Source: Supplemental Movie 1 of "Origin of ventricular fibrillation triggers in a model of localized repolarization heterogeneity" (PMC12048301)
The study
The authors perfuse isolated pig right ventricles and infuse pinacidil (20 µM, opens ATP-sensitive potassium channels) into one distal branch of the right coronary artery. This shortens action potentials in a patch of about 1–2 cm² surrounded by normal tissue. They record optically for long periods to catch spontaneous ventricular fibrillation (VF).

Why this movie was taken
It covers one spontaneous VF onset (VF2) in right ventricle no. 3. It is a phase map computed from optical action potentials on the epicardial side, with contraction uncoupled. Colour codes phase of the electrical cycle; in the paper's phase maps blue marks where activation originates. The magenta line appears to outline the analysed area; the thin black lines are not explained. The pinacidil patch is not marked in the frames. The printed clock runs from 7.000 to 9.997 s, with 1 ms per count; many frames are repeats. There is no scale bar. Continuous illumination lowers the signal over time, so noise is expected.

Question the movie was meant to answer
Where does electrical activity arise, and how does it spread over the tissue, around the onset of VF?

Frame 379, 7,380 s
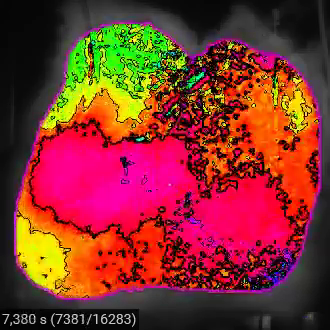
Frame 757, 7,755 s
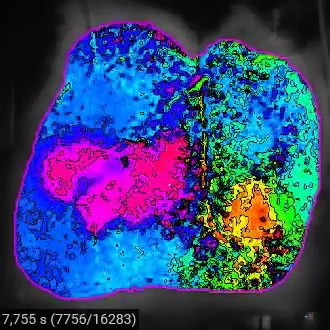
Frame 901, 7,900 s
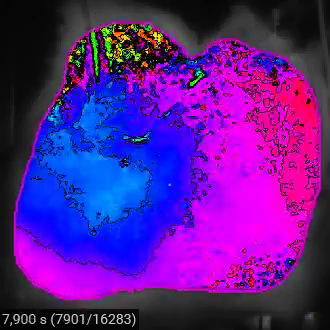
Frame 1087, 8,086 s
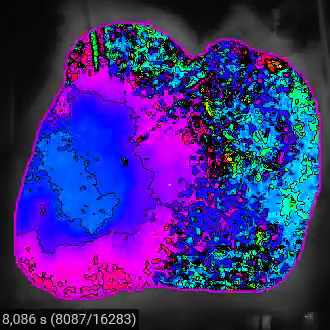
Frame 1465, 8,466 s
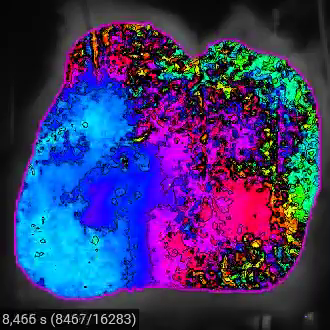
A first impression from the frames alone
The first early beat may arise near an internal seam of the band, not only at its outer border. At 7.755-7.770 s a diagonal strip between two recovered patches stays nearer the activation phase than either neighbour. The earliest phase of the triggering beat at 7.855 s lies in the same part of the band and appears to overlap or adjoin the upper end of that strip. The notes explain the strip as last to repolarize and place the trigger at the lobe-facing border. If the two sites coincide, a strip of longer action potentials between two short ones could supply current from inside the territory, so the relevant gradient would be a small internal one. The overlap is judged by eye, and most of the band shows late-recovery phase between the two events.

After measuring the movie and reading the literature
Triggering beat starts beside, not on, the seam
A late-recovering strip divides the drug-treated patch of this pig heart, but in both recorded fibrillation onsets the triggering beat first appeared on the surface a few millimetres beside that strip; what caused it is untested.

First, what could not be tested: there is no raw voltage at the seam, so whether it carried a small residual depolarisation is unknown. What follows rests on phase, in two fibrillation onsets of one ventricle.

The seam is real. The drug-treated territory recovers as two patches with an oblique late strip between them: hue 274-279 on the strip against 309-318 in the patches at 7.755 s. It recurs at the same place before the other onset, VF6, and the authors' APD80 map shows it as a green band between blue lobes.

The triggering beat does not begin on it in either onset (0 of 2). In VF2 the earliest pixels stay at x 91-92, y 154-159 at ten of ten levels, a median of 19-25 px from the strip's axis, roughly 4-7.5 mm on an inferred scale. The strip's first crossing follows by 2-3.5 ms. By frame 856 the origin is at hue 269±2 and the strip at 285±4. Strip and neighbours share nearly the same phase from frame 801 to 841, with no visible early foot. The timing code finds one site for two of two paced beats. The authors' VF2 star maps about 4 px from my site.

Several results weaken this. The delays are mostly shorter than the 5 ms frame spacing. At frame 851 the strip's minimum differs from the trigger by only 2 degrees, and a second faint early spot lies near the strip. The VF2 distance is ordinary for the band (median 25.6 px). In VF6 the focus is closer, median 15-22 px and minimum 10-15 px from the strip's other end, and tissue near it recovers as late as that end. So VF6 separates the two less cleanly than VF2.

The cause of the beat is untested. The authors propose re-excitation by late tissue outside the border; their traces show tissue 5 mm outward not yet repolarised. In this movie, however, the point mapped from that marker already has resting-like phase by frame 836. Phase may hide incomplete recovery, and my mapping is approximate. A deeper source reaching the surface also remains possible.

A side discrepancy: the published VF6 star maps about 40 px from the focus in Movie 2, possibly through registration error.

Verdict: the seam is real and already plotted in the source paper. Its proposed role as the trigger's site fails the first reader's registration test in VF2 and is not supported in VF6. A contribution as a second current source is untested and, in my judgement, unlikely.

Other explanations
1. Seam supplies the current. For: late-recovering strip 4-7.5 mm from the VF2 focus and nearer still in VF6; the VF6 focus recovers late itself; faint early spot beside the seam at frame 851; no seam voltage. Against: earliest activation off the ridge in 2 of 2 onsets; ridge activated later; matched phase for 40-50 ms in VF2. About 10%.
2. Breakthrough from deeper or endocardial tissue. For: early area spreads about 30 px along x=90 in 5-7 ms; only the epicardium was analysed. Against: nothing direct; no depth data, so untested. About 25%.
3. Injury current or automaticity at the drug border, raised by the authors for longer-coupled triggers. The 227 ms coupling argues against it; untested. About 10%.
4. Other or undetermined source. About 5%.
Separately, that the seam is only a phase artefact: about 2%, since it recurs in VF6 and in the APD80 map.

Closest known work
PMC12048301 (source, opened) is nearest: same recording, reports a border-zone origin, proposes phase 2 re-excitation from outside, and plots the strip without comment. What is left as new is only the measured distance and delay between strip and origin in these two onsets, a negative result.
PMC10150924 (opened at matching passages): cites Liu et al. that steep repolarization gradients may generate premature activations; same idea, no internal strip.
PMC9674780 (search opening only): regional dofetilide and pinacidil in pig hearts, T-wave markers.
PMC10064840 (search opening only): optical mapping of torsades initiation in rabbit long QT hearts; different substrate.

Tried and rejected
The first registration of Movie 2 failed on a broken mask (overlap 0.37) and was redone (0.99); the a check registered coordinates are discarded. VF6 ROI traces in a check used unregistered coordinates and are not used. The VF6 earliest site in a check caught noise at the window start and was replaced in a check. Broad top-3% centroids in a check mixed in lobe noise; restricting to the band gave stable positions, but means that sites outside the band were not competed. The x=90 activation profile has one minimum, at y=154, which does not exclude the faint spot near (105,182) in a check. Speeds and mm gradients were not pursued because the scale is uncertain.

